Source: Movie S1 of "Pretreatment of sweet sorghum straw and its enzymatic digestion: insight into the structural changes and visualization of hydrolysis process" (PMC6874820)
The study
The authors pretreat sweet sorghum (Sorghum bicolor) straw with dilute alkali, acid or hydrogen peroxide, then examine its composition and structure and how cellulase acts on it, using spectroscopy, X-ray diffraction, electron microscopy and light microscopy.

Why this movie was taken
It follows enzyme treatment of plant tissue in real time. A transverse stem section (fifth internode; 20 µm thick in the matching figure), dewaxed and pretreated with 2% NaOH, is incubated with cellulase from T. longibrachiatum (roughly 9 FPU per g substrate) in a dish at room temperature. Single bright-field view, 10× lens, of a vascular bundle area; the paper names parenchyma cells, sclerenchyma cells surrounding the bundle, and sieve tubes in this tissue. No fluorescent marker is described for this movie; the yellow-orange colour is not a reporter. It covers 6 h, recorded at minute-scale intervals and played at 1000 times real speed. No clock or scale bar is visible in the frames supplied.

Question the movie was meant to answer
How do the cell walls of the different tissues change during cellulase treatment, where, and when?

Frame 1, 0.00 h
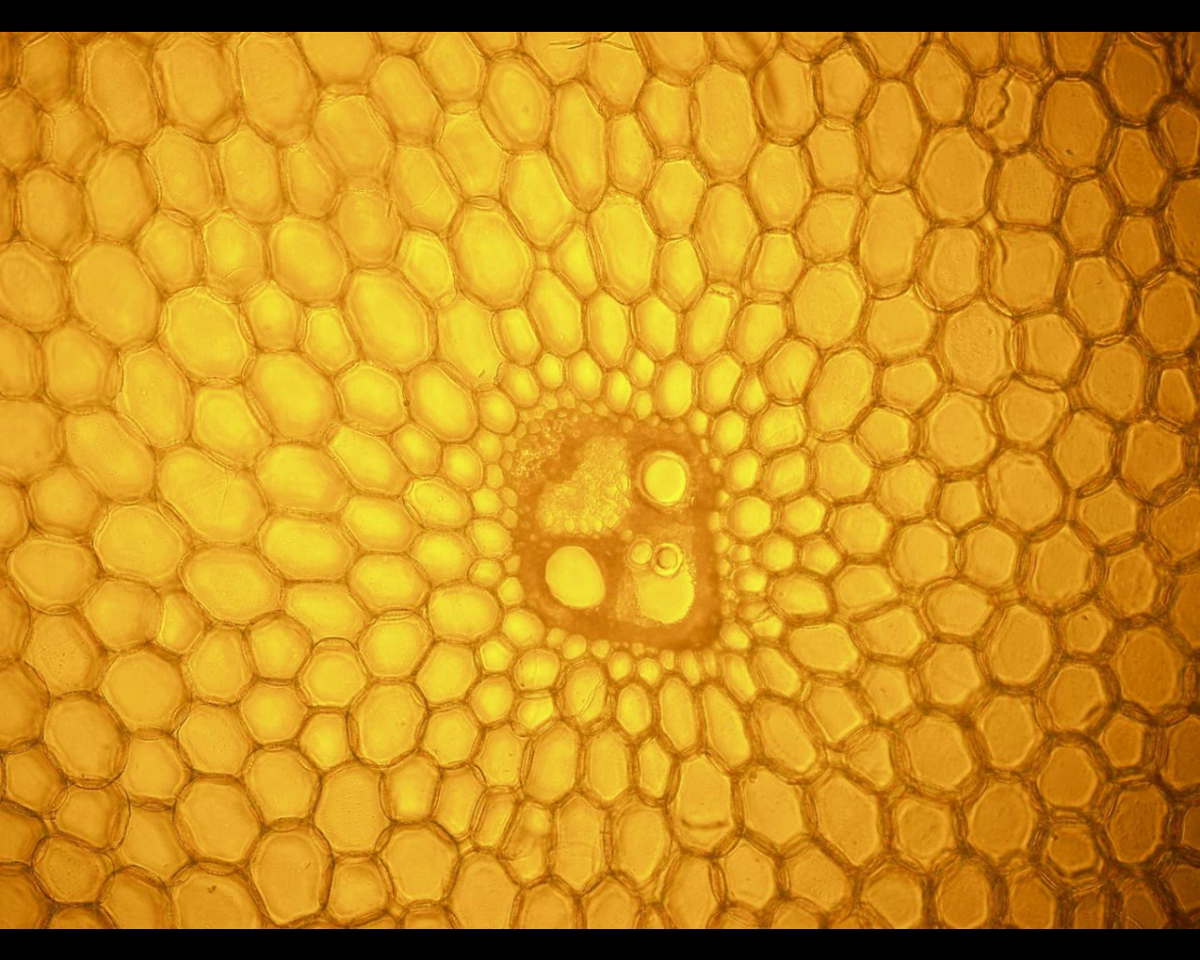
This is dead tissue, a sorghum stem cut across one vascular bundle, so anything that happens will be enzyme chemistry on cell walls rather than a cellular response. Large, thin-walled parenchyma cells, which in the living stem store water and sugar, surround the bundle and become smaller toward it. Inside, two wide metaxylem vessels that once carried water flank the bundle's axis. At one pole lies the fine mesh of phloem, sieve tubes with their companion cells; at the other, a cavity with small ringed elements is probably the protoxylem and its lacuna. Small, thick-walled sclerenchyma cells form the supporting sheath.

In grasses, alkali generally strips lignin and breaks ester links to hemicellulose, exposing cellulose. The added cellulases cut glucan chains internally and from their ends, releasing soluble sugars. The test is which walls yield first: thin, lightly lignified parenchyma and phloem would be expected to give way before sclerenchyma and vessels.

At this starting point the wall network is continuous, with nearly all cells outlined by complete walls and the phloem mesh still in place, so pretreatment has left the architecture standing. Illumination falls off across the section, so wall darkness cannot be read as lignin content.

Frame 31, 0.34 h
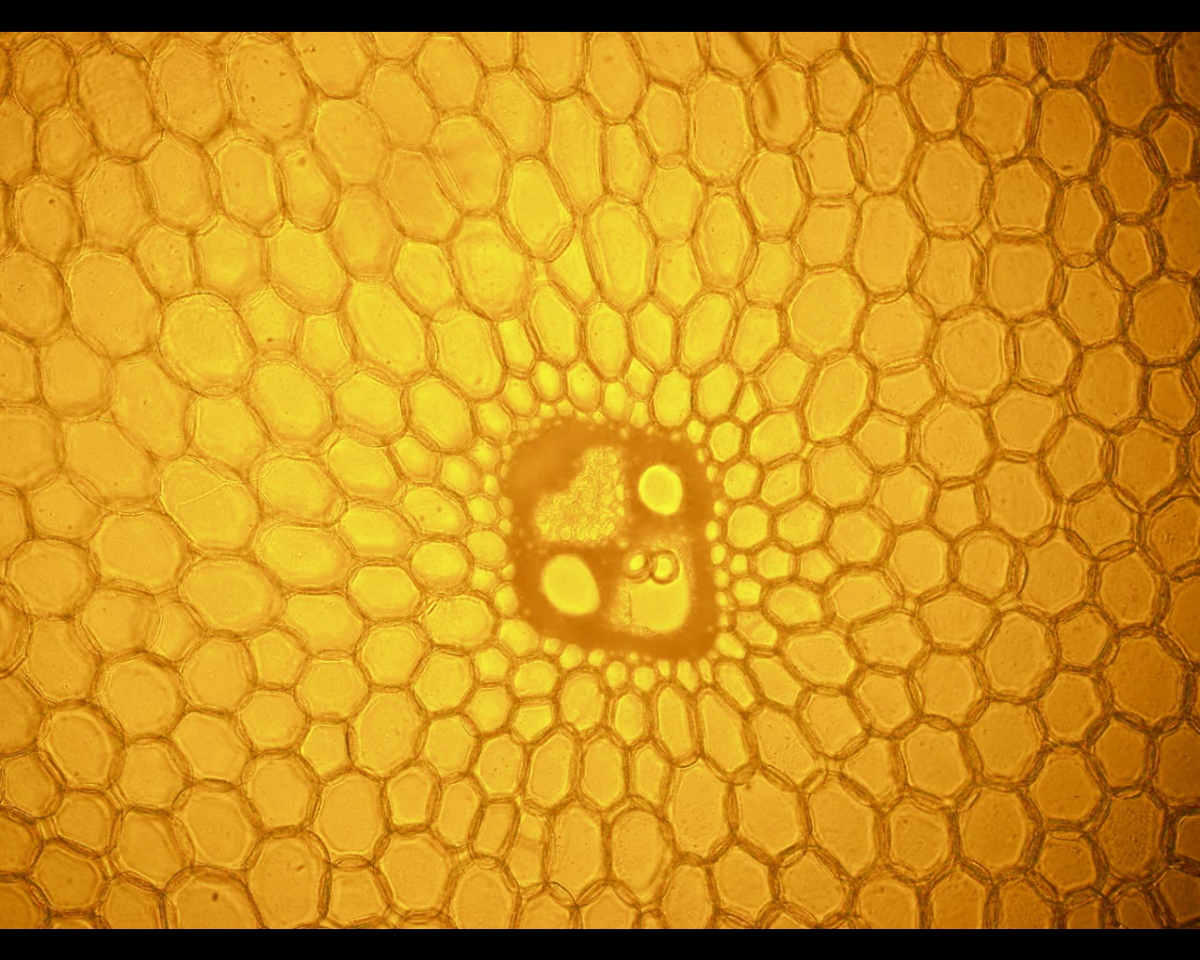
Cellulase has not visibly broken the walls in these first 20 minutes. Every tissue keeps its layout: the parenchyma is still a closed network, the phloem mesh persists between the two metaxylem vessels, and the sclerenchyma sheath is intact. Enzyme is probably already binding and cutting glucan chains, but in a multilayered wall scattered cuts can accumulate before thickness or shape changes. Room temperature, below the usual optimum for *Trichoderma* cellulases (around 50 °C), should prolong this lag, as should slow entry of the proteins into nanometre-scale wall pores.

The section itself shifts slightly and probably settles as it soaks, and a ragged wall fragment in one parenchyma cell disappears from view after about 10 minutes. Parenchyma walls now look thinner and more clearly double, while sclerenchyma lumens near the phloem blur into a dark band. Since these changes come with a new focal plane, they are not evidence of digestion.

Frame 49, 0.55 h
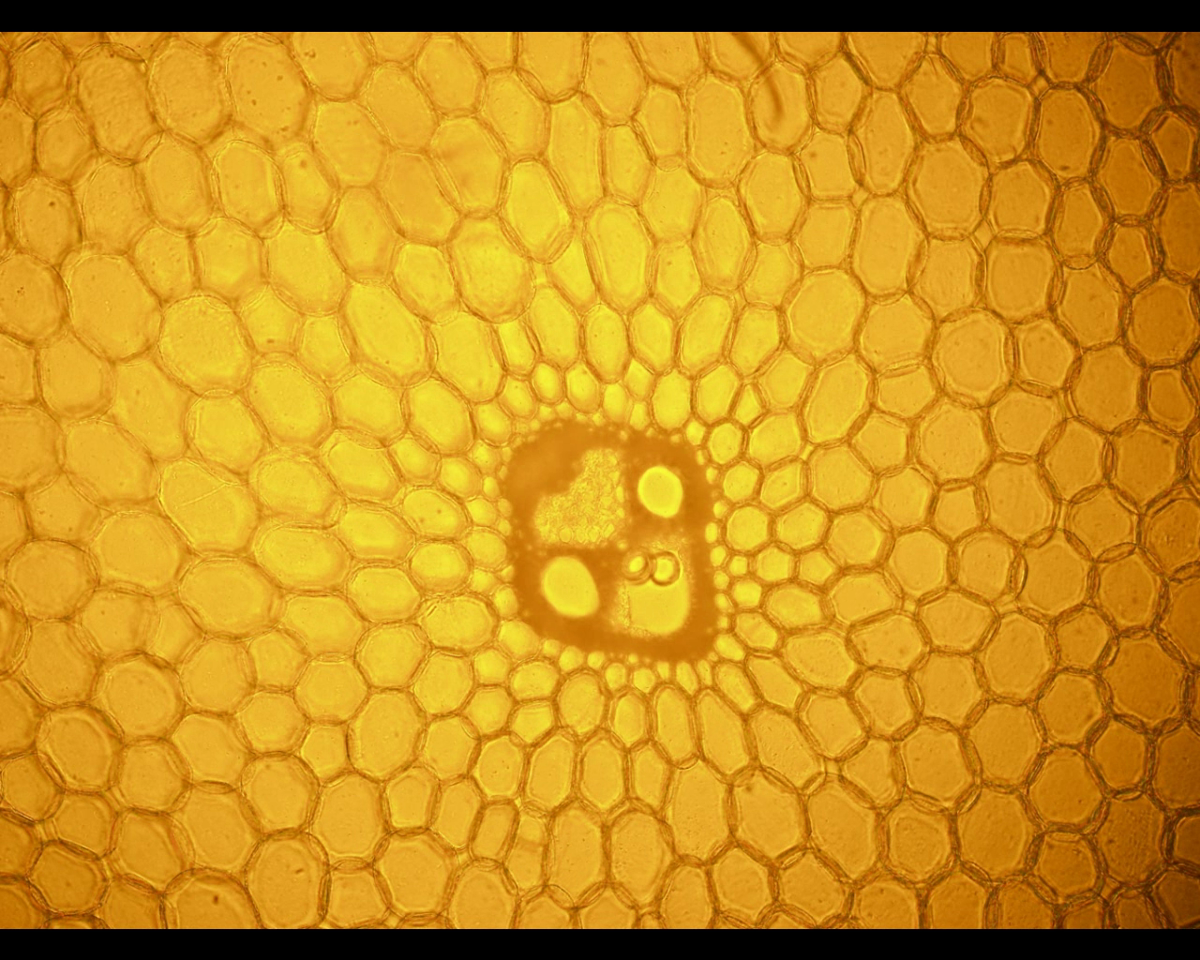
The tissue is still in its lag phase: after about 33 minutes in cellulase, no wall has visibly opened in any tissue. Parenchyma cells keep the same neighbours and closed outlines, the two metaxylem vessels keep their shape, and the phloem mesh and sclerenchyma sheath remain in place. Parenchyma walls look slightly paler, but their contrast rises and falls with focus, so this is not evidence of wall loss.

The persistence of even the thin parenchyma walls fits slow erosion better than rapid collapse. Cellulose microfibrils lie in many overlapping layers, so those still uncut can carry the shape while enzymes probably shorten chains at exposed surfaces. Neighbouring cells also stay joined, so there is no sign of the middle lamella between them failing. Bright field cannot show sugar release, so it cannot distinguish such early hydrolysis from enzyme that is still mostly diffusing in and binding.

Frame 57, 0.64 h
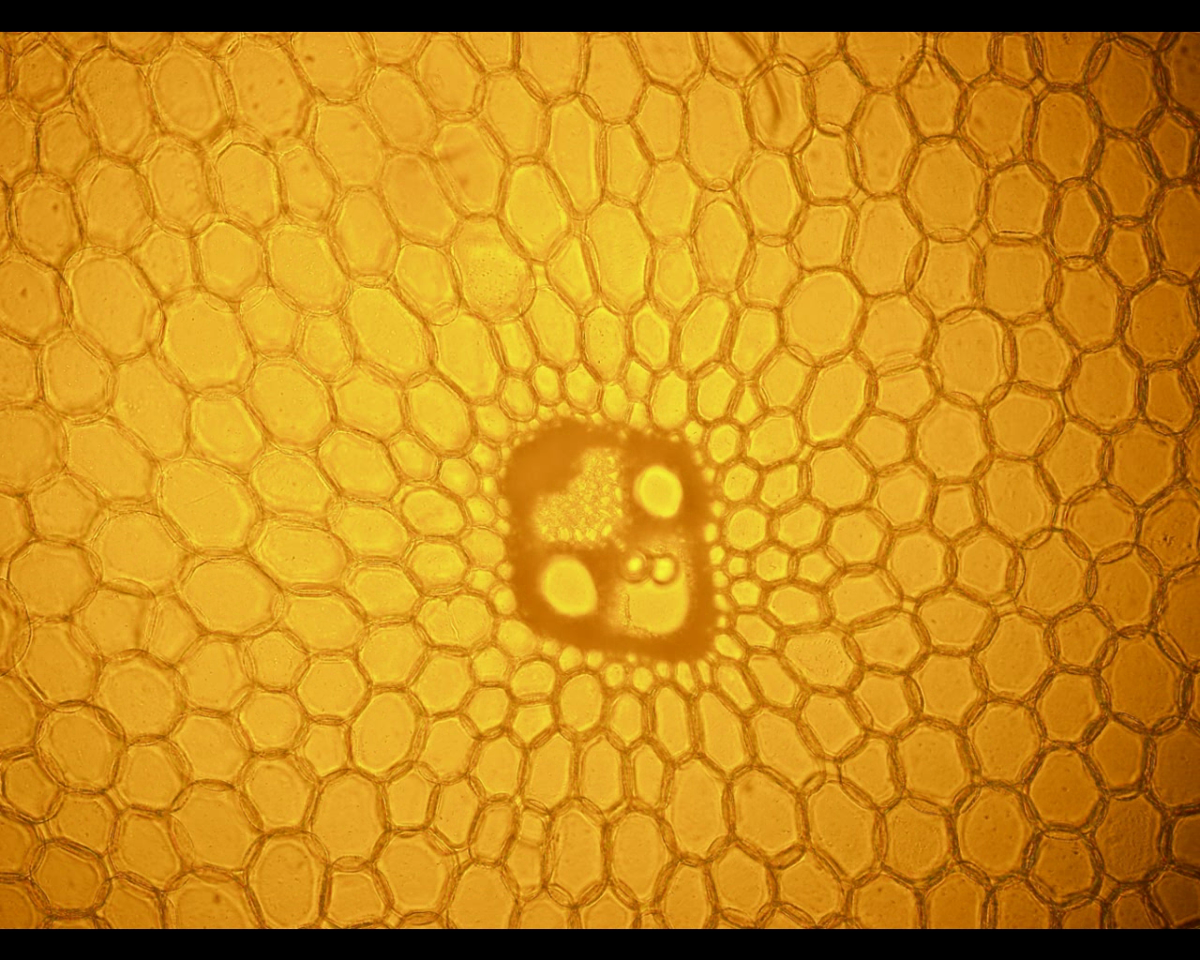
The walls remain in the lag phase: over these five or so minutes cellulase opens no cell and separates no neighbours. The parenchyma beside the bundle keeps the same cells, corners and shared walls, and the phloem mesh, both metaxylem vessels and the sclerenchyma sheath stay in place. Parenchyma walls now look darker and crisper, the reverse of their earlier paling. Hydrolysis cannot put wall material back, so this supports the view that the paling was a focus effect.

The lens-shaped double outlines between parenchyma cells should not be read as middle lamella failure. They probably show the upper and lower edges of walls running obliquely through a section about 20 µm thick. While these walls sharpen, the bundle's vessel rims soften, so the two tissues probably lie at slightly different heights, perhaps because alkali-swollen parenchyma buckles around a stiffer, more lignified bundle. Enzyme is probably still penetrating and nicking exposed glucan chains, with enough uncut microfibrils left to hold every cell's shape.

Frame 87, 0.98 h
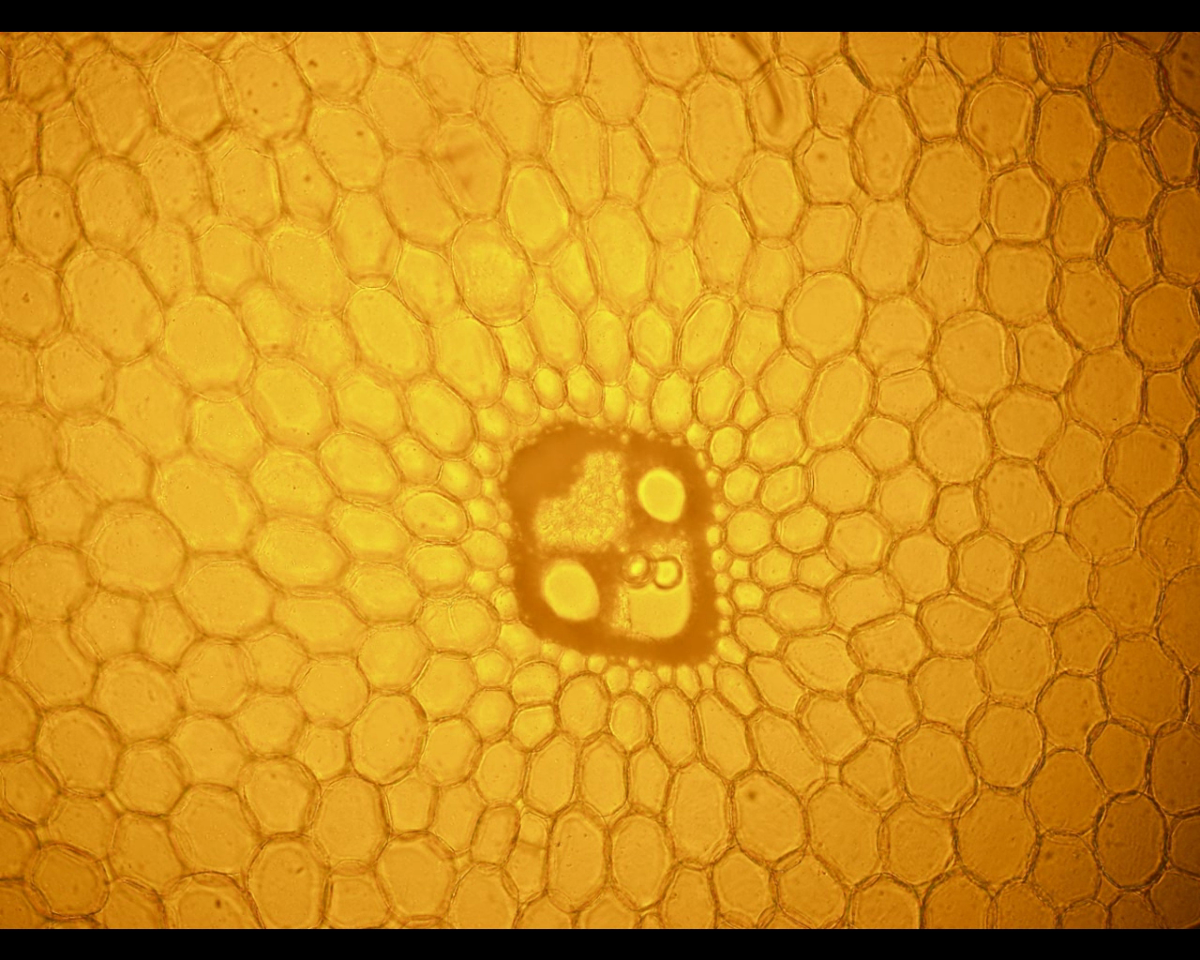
The parenchyma may be starting to lose wall material, though no cell has opened. Over these 20 minutes its walls fade from dark, doubled bands to thinner, paler lines, fairly steadily and most clearly in the second half, while the sclerenchyma sheath stays dark and both metaxylem vessels keep their shape. That contrast is what selective digestion would give: cellulase probably gets into thin, alkali-loosened parenchyma walls more easily than into thick walls where residual lignin shields the cellulose.

Focus remains a strong rival, because the vessel rims and ringed xylem elements sharpen as the parenchyma fades, and similar paling reversed earlier. Continued fading after refocusing would favour erosion. The phloem mesh also turns grainier and less resolved, but its outline is unchanged, so sieve-tube wall loss is not established.

Parenchyma cells keep their corners and neighbours, so any thinning has left enough cellulose and middle lamella to hold the network together.

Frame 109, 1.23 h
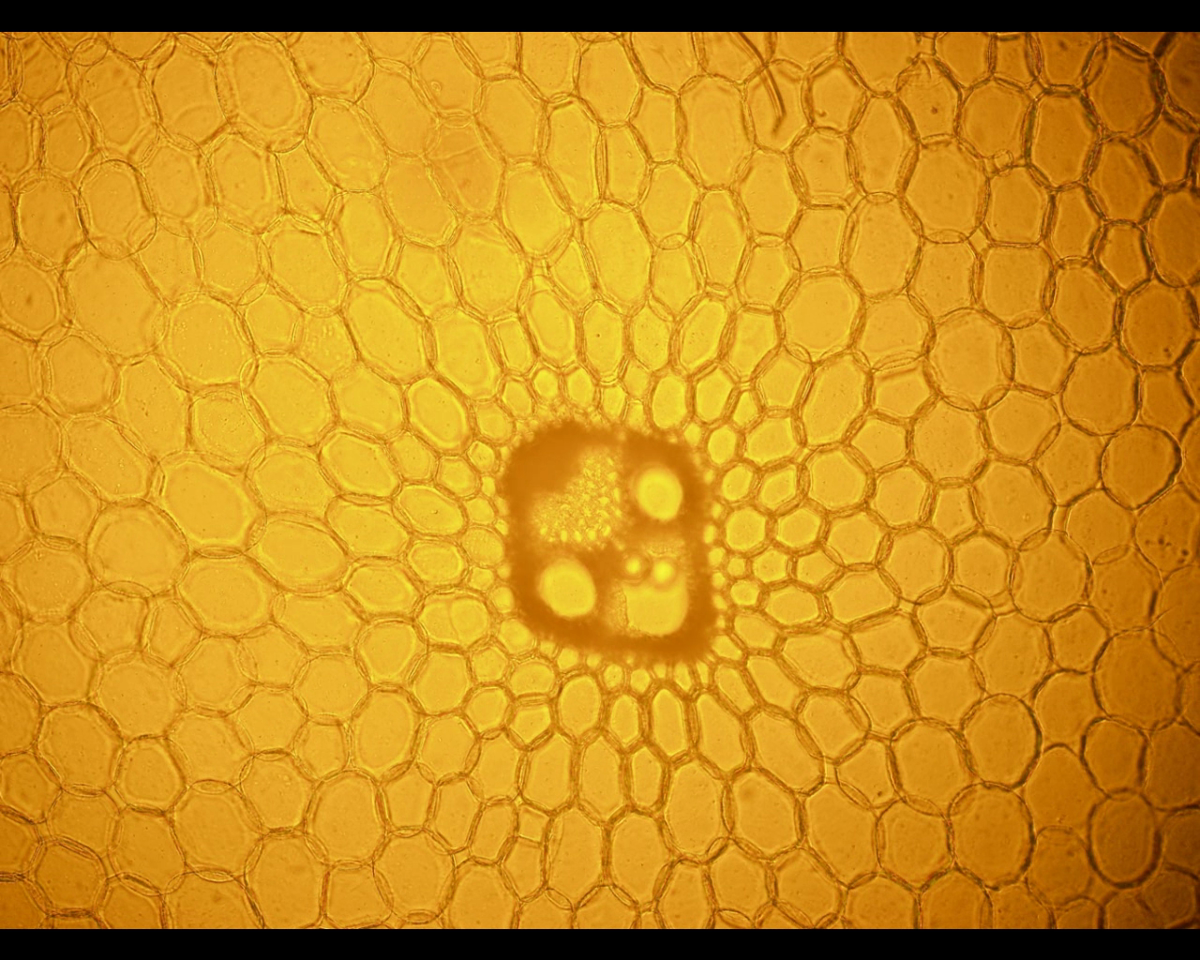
No cell has opened after about 74 minutes in cellulase, but the parenchyma no longer behaves alike around the bundle. Between 1.03 and 1.11 h the walls toward the protoxylem pole turn dark, crisp and doubled again, regaining nearly all their earlier contrast, while the vessel rims and ringed xylem elements blur. Hydrolysis cannot rebuild a wall, so most of the fading there was optical.

On the phloem-side flank the outer parenchyma also comes back into sharp view, yet its walls return as thinner lines and stay about a quarter below their contrast at half an hour. That is the first hint of real wall loss, perhaps because enzyme reaches these cells sooner or their walls are thinner. A tilted section could still hold this flank off its best focus.

The phloem survives: its small lumens show again as separate bright spots, so the graininess at 0.98 h was not loss of sieve-tube walls. Parenchyma cells keep closed outlines and shared corners, and the sclerenchyma sheath keeps its outline, so adhesion between cells has not visibly failed. Cellulase is probably still cutting exposed chains, with enough intact microfibrils left to bear the shape.

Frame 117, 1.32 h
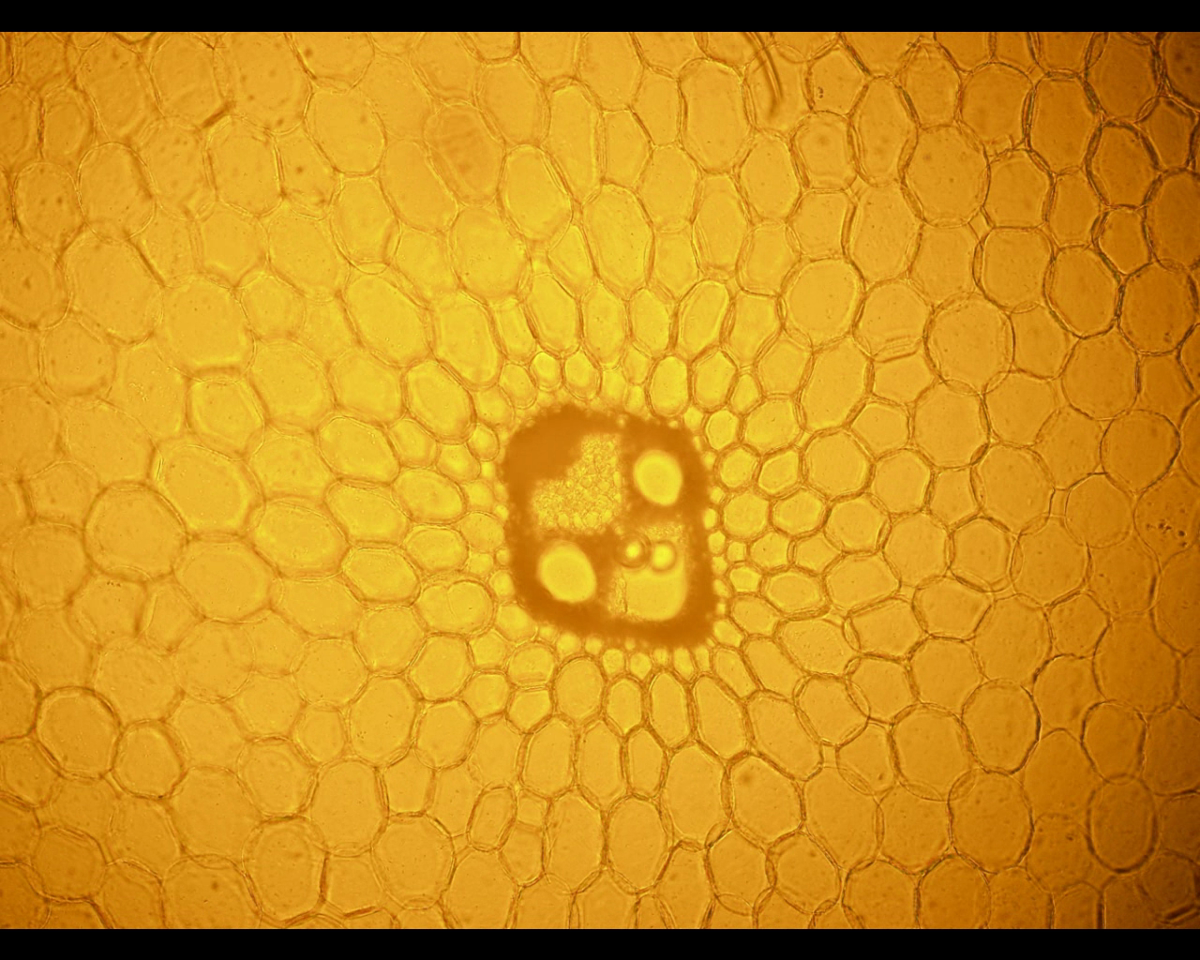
Cellulase opens no cell and detaches no neighbours over these five or so minutes. Parenchyma cells around the bundle keep their closed outlines and shared corners, and they drift with the bundle almost as one sheet. That means the middle lamellae and the remaining cellulose still join the tissue mechanically.

Parenchyma walls look thinner again all around the bundle, but the vessel rims and ringed xylem elements sharpen at the same time, the pairing that proved largely optical before. The fading is uneven, though. The outer parenchyma on the phloem-side flank, which had not recovered at the last refocusing, is now down to little more than half its early contrast, while the cells beside the bundle keep most of theirs. A tilted or buckled section could do this, and so could earlier or faster wall erosion on that flank; this single new view cannot separate them.

The phloem turns from bright spots to a finer mesh without shrinking or tearing, so its sieve-tube walls probably persist. Cellulase is probably still cutting exposed chains without yet breaching the load-bearing wall.

